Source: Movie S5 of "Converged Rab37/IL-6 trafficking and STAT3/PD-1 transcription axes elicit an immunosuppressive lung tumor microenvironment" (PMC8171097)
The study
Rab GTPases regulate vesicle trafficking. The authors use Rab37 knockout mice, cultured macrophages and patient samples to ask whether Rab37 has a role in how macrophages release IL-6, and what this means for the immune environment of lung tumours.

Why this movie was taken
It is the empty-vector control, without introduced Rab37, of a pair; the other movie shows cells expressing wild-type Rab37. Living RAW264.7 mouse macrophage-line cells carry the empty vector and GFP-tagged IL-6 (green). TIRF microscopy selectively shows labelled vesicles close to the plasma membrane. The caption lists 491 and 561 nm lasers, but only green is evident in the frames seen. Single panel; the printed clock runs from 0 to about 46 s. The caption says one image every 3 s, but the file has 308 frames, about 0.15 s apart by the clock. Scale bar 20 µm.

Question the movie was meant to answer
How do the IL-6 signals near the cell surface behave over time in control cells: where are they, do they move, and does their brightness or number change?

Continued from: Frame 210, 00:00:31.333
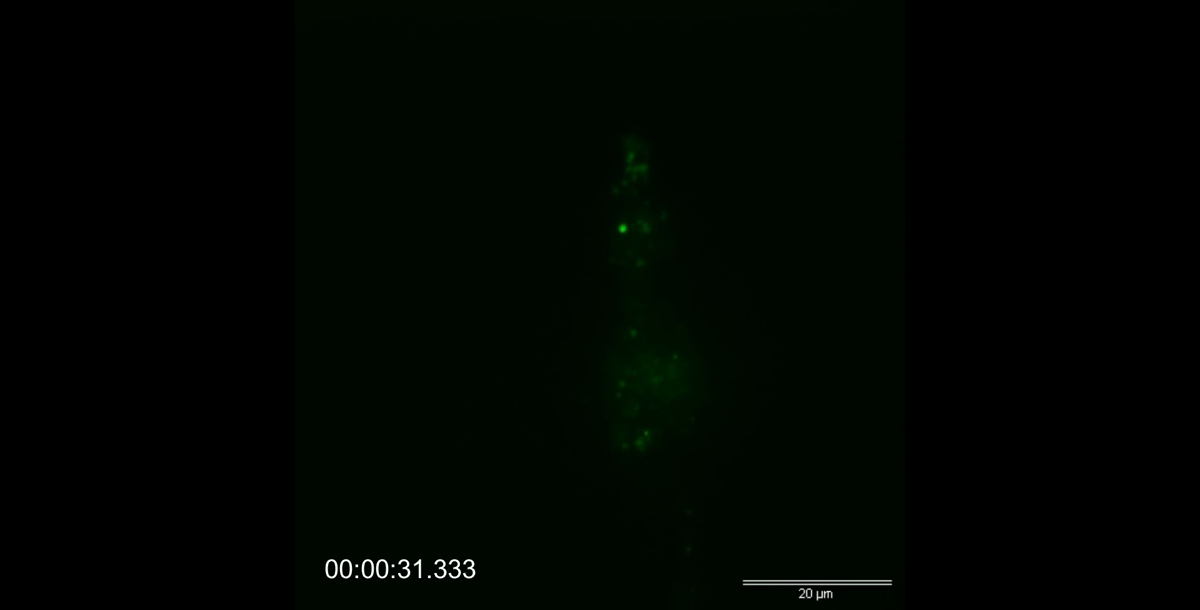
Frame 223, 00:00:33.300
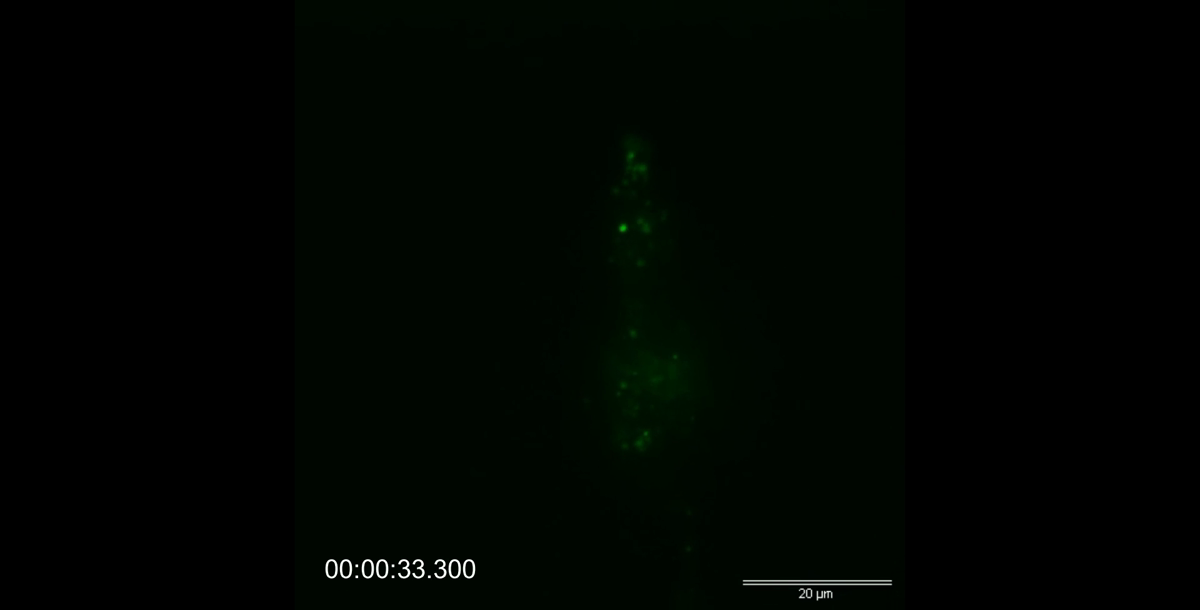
The control cell keeps rearranging IL-6 cargo at the inner site across the extension from the brightest punctum, which resolves into two small puncta a little over 1 µm apart. The arm that reached toward the brightest punctum rounds up into a separate spot that brightens by 32.4 s and persists to 33.3 s, while the original spot keeps its signal. This suggests a cluster of at least two carriers, or a lobed endosome dividing, with nothing travelling in from elsewhere. Video compression could exaggerate the sharpening.

The joined puncta in the tip cluster also look more separate, which favours neighbouring carriers jostling over true merging. A very faint smudge about 3 µm outside the body's flank becomes about twice as clear near 32 s and could be a carrier in a thin, otherwise unseen margin. The brightest punctum dims by about a fifth in place, and its earlier reversible dimming makes another change in depth likely.

The newer carrier behind the tip cluster has now stayed about 15 s, and the lower group holds its sites. The brighter member of the edge pair starts to shift, by about 0.3 µm. No abrupt loss indicates IL-6 release.

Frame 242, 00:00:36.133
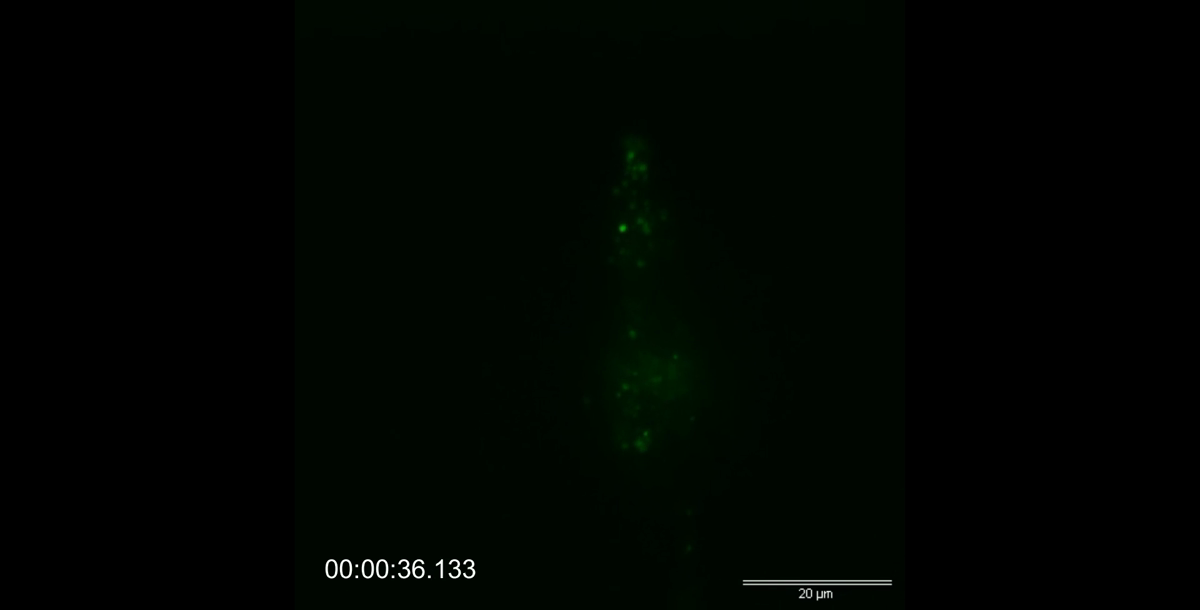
The control cell now shows its first directed IL-6 transport near the membrane. A punctum emerges at about 34 s beside a faint, stationary one just behind the tip cluster and runs toward the body in a nearly straight line. It covers at least 1.1 µm by 36 s and stops about 3 µm from the brightest punctum. At about 0.6 µm/s, this is at the slow end of what motor-driven vesicles do in other cells, so a brief microtubule run is likely, though a pull by actin or a membrane tubule is possible. The punctum brightens as it goes, as if settling closer to the membrane, and the stationary one stays behind. A second, dimmer spot on the body side of the brightest punctum is close to flicker.

The two puncta resolved from the inner site persist, supporting separate carriers there. The smudge outside the body's flank also stays, making a real carrier in a thin margin more likely. The brighter member of the edge pair shifts another 0.3 µm or so, consistent with slack in a tether.

The newer carrier behind the tip cluster has stayed about 18 s, and the brightest punctum and lower group hold their sites. No abrupt loss indicates IL-6 release.

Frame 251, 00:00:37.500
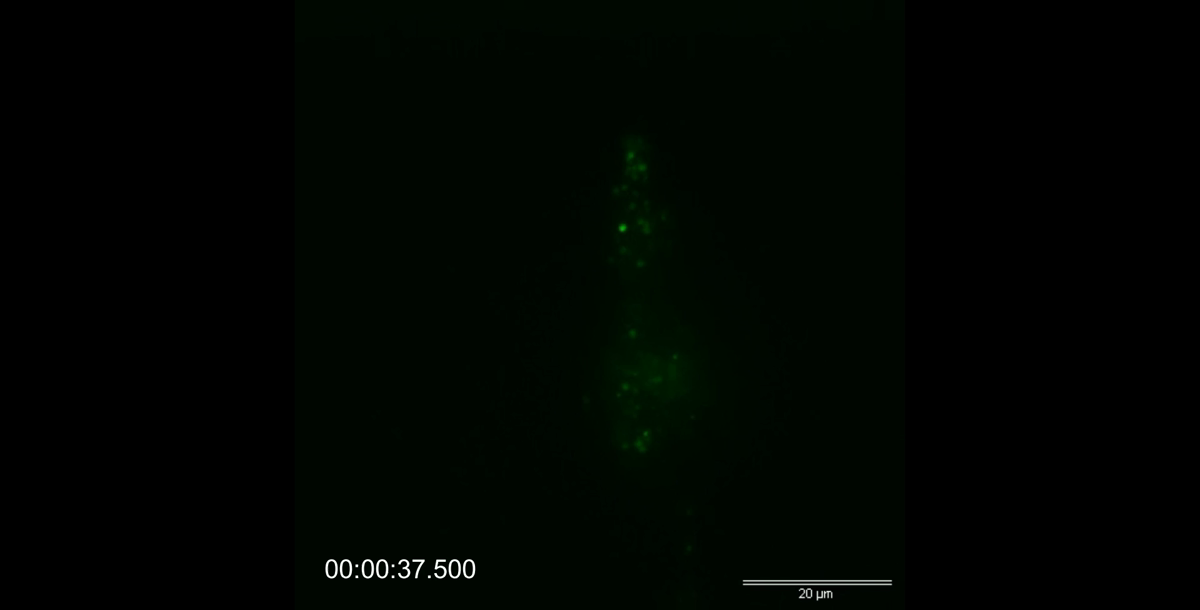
The control cell keeps nearly all its IL-6 carriers confined over this 1.4 s, with small rearrangements in the extension. Of the two carriers behind the tip cluster, the newer one, nearer the tip, shifts about 0.5 µm toward the body in under a second, bringing the pair closer together. After nearly 20 s at the membrane, this shows that its hold is not permanent. The speed, about 0.7 µm/s, resembles that of the run seen shortly before, so a short motor-driven step is as plausible as a slip on a slack tether.

The carrier that made that run now stays where it stopped and brightens a little, as a newly captured carrier might. The dim spot on the body side of the brightest punctum, which I called close to flicker, is now more distinct. It brightens in place, so a carrier there may be settling deeper into the TIRF field, but much of the gain comes in the last few tenths of a second and could be video compression.

The two puncta from the inner site persist, as does the smudge outside the body's flank. The edge pair and lower group hold their sites, and no abrupt loss indicates IL-6 release.

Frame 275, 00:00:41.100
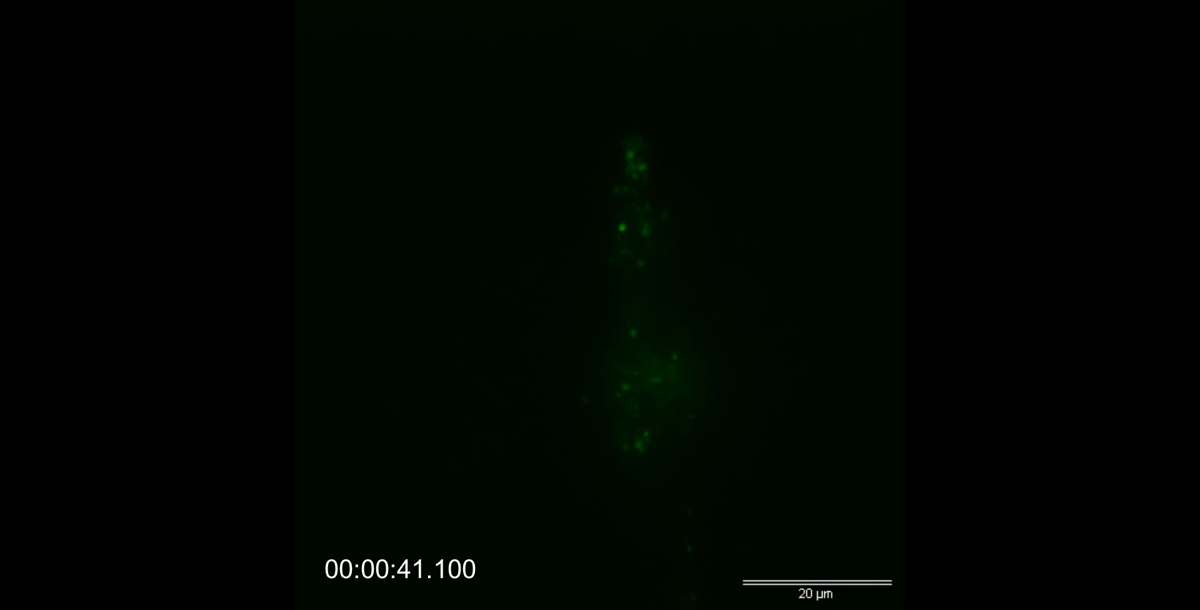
The control cell keeps its long-held IL-6 carriers near the membrane while weaker ones in the extension turn over. The carrier that had run in from behind the tip cluster breaks into fainter spots from about 38 s and is no longer a distinct punctum by 41.1 s. The spot on the body side of the brightest punctum also becomes dimmer and more diffuse. Both fade over a second or more without a flare, so they probably made temporary contacts and then sank or dispersed, although an unseen quick fusion remains possible.

The two puncta resolved from the inner site now form one elongated spot. Most of their signal is still there, which fits a cluster or lobed endosome closing up better than cargo discharge; true merging cannot be resolved.

The brightest punctum dims by about a third in place. It has recovered from a similar drop before, so another tilt or small inward shift is more likely than bleaching. The newer carrier behind the tip cluster finishes its move toward the body by about 39 s and lies about 1 µm from its older neighbour after some 23 s at the membrane. The edge pair, lower group and flank smudge hold their sites. No identifiable IL-6 release occurs.

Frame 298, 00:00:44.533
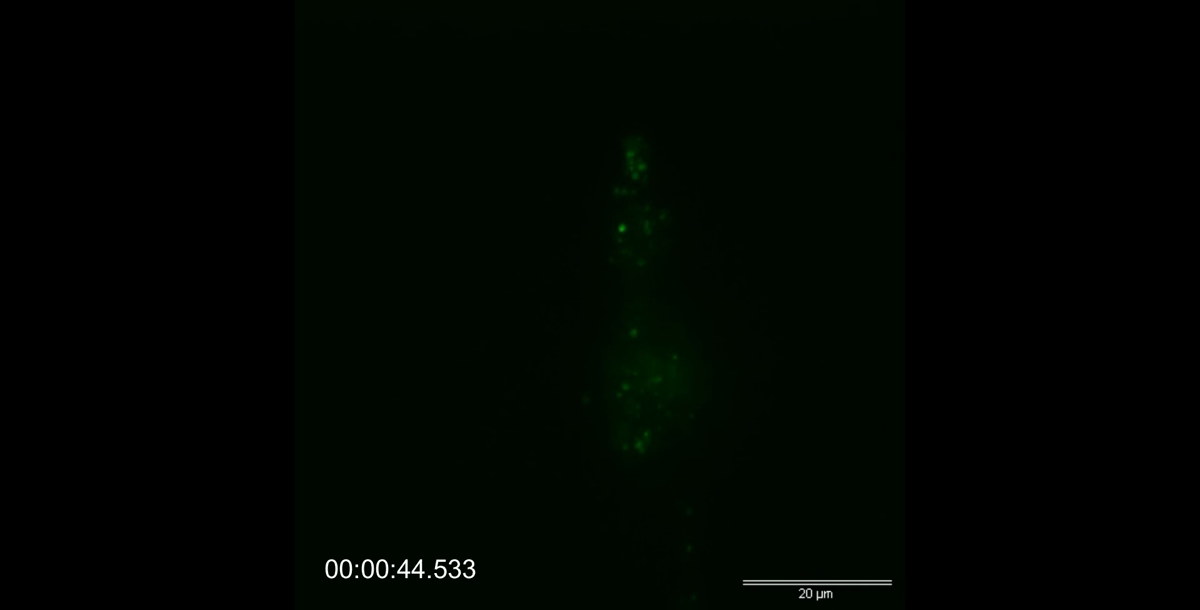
The control cell shifts IL-6 signal between neighbouring sites in the extension without any clear discharge. The body-side member of the tip cluster about doubles in brightness between 41 and 43.6 s and then loses roughly a fifth of that, without vanishing; the drop is abrupt enough that video compression may contribute. A small punctum just on the body side of the brightest one also about doubles. Both gains occur in place, as carriers settling closer to the membrane would show.

The elongated inner spot across from the brightest punctum weakens and becomes patchier by 44.5 s, with its centre more than 0.5 µm closer to the tip. Over the same seconds, the weak outer remnant beside it, faint since about 16 s, becomes more distinct at its displaced site, nearly 1 µm from where the original carrier lay. It is still far dimmer than that carrier, so this is a partial gain rather than refilling of the old site. Opposite changes so close together argue against bleaching or focus drift, and fit separate carriers tilting or bobbing in and out of the TIRF field.

The newer carrier behind the tip cluster has stayed about 26 s, and the faint third spot beside the pair is slightly clearer than before. The lower group and flank smudge hold their sites, and no complete loss indicates IL-6 release.

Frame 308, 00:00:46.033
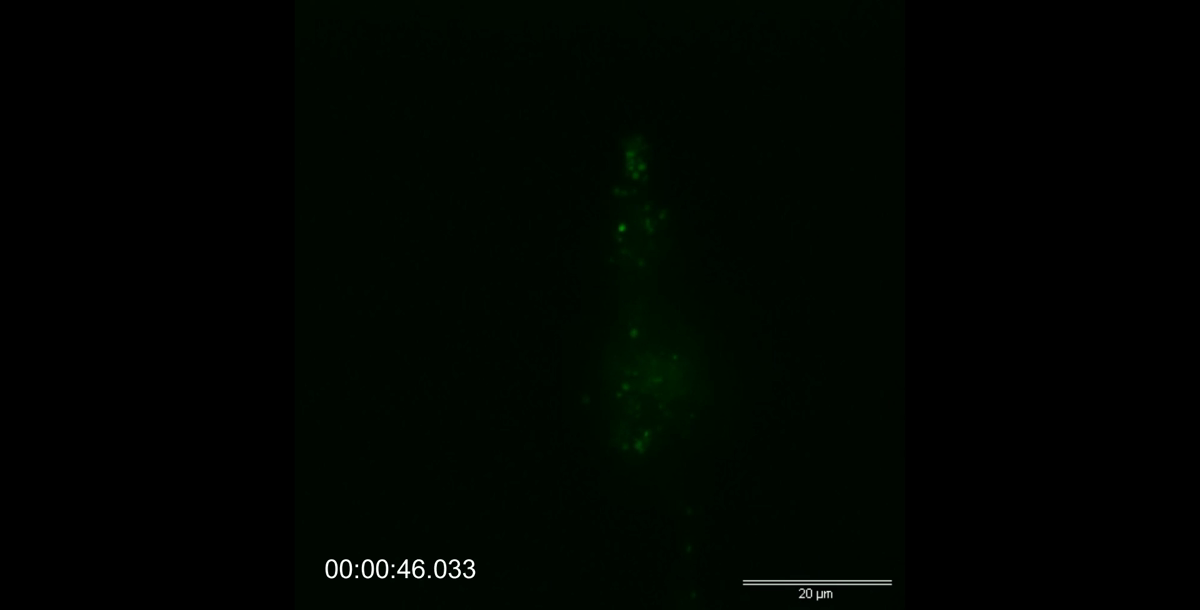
The control cell ends the recording with most of its IL-6 carriers still confined near the membrane. The inner patch across from the brightest punctum bends into a short arc and shifts about 0.3 µm toward the outer remnant, which stays distinct, supporting a carrier cluster turning on its tethers. The carriers behind the tip cluster blur toward one another but keep most of their signal, about 28 s after the newer one emerged, so this is probably jostling or compression, not discharge. A few faint puncta on the body's far flank weaken slightly without flaring.

Across 46 s, the near-membrane pool is rearranged but not emptied: the number of puncta stays near thirty and the total signal changes by only a few percent. Long-held carriers rock in place, the brightest dims, recovers and dims again, weaker ones come and go, and one carrier makes a directed run. The cell's own machinery, whichever Rabs are involved, probably holds most carriers in place. Brief or dim fusions could be missed, and one abrupt loss near 30 s might be one. The caption's 46 s total agrees with the clock but its 3 s interval does not match the number of frames, so speeds rest on the clock. Rab37's contribution cannot be read from this control alone.

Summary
Macrophages make IL-6 in the ER and Golgi and ship it in membrane carriers that Rab GTPases help move, tether and fuse. This control cell begins with about thirty IL-6-GFP puncta near its adherent membrane, in the body and in an extension about 25 µm long that could belong to a neighbour. Through about 10 s nearly all stay within a few tenths of a micrometre of their sites, probably tethered or held in cortical actin.

Slow, local exchange then becomes visible. At 13-15 s a carrier across the extension from the brightest punctum divides, and part of it joins its inner neighbour, which gains about as much signal as the first loses. One carrier appears beside an older one behind the tip cluster at about 18 s and stays to the end. One member of the edge pair loses about two thirds of its signal by 27 s while its partner does not, and a neck carrier fades from about 20 s. A spot that brightens from 25.5 s vanishes between 29.4 and 30.3 s. At 34-36 s one carrier runs at least 1.1 µm toward the body at about 0.6 µm/s, then fades by 41 s. The brightest punctum dims by nearly half by 6 s, recovers by 16-27 s and ends at about half its starting signal. The pool is rearranged but not emptied.

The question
The movie answers this partly. IL-6 signals lie in the body and extension, mostly confined, with slips of 0.5-1 µm and one clear directed run. The frames at 0 and 10.2 s show stability; 16.0 s shows transfer between neighbours, 27.1 s local loss, and 36.1 s the end of the run. Brightness changes carrier by carrier and often reversibly, while the number stays at about 25-32 and total signal varies by only a few percent, so bleaching is minor. Secretion is not settled: IL-6 is soluble, so fusion need leave no spreading patch, and only the loss near 30 s looks at all like release. Compression and depth change also alter brightness. In the paired movie the puncta rearrange more within 10 s, but each movie is one field with different cells and brightness, so this does not establish an effect of Rab37. The caption's 3 s interval does not fit the frame count, although its 46 s total matches the clock.

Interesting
The split and joining at 13-15 s suggests that cargo can pass between carriers at the membrane. I am fairly confident of the movement and matched signal, unsure whether membranes fused. A second label on the carrier membrane or photoconvertible IL-6 would separate merging from touching.

The brightest punctum dims, recovers and dims again without leaving its site. A carrier tilting or bobbing in depth is the simplest explanation; emptying and refilling is possible. Confidence in the cycle is high, in the cause low. Alternating TIRF and widefield imaging would test it.

The spot that brightened for about 3 s and disappeared within about a second near 30 s could be a fusion or a quick retreat. Confidence in release is low. A pH-sensitive IL-6 tag with faster imaging would distinguish them.

A faint punctum beyond the body's lower end moves about 1.4 µm farther out by 21 s and then stays, while a smudge outside the flank becomes clearer after 32 s. Both could be carriers in thin, unseen margins, or cargo left outside the cell. Confidence is low. A membrane dye, with extracellular acid quenching of the tag, would distinguish enclosed from external cargo.

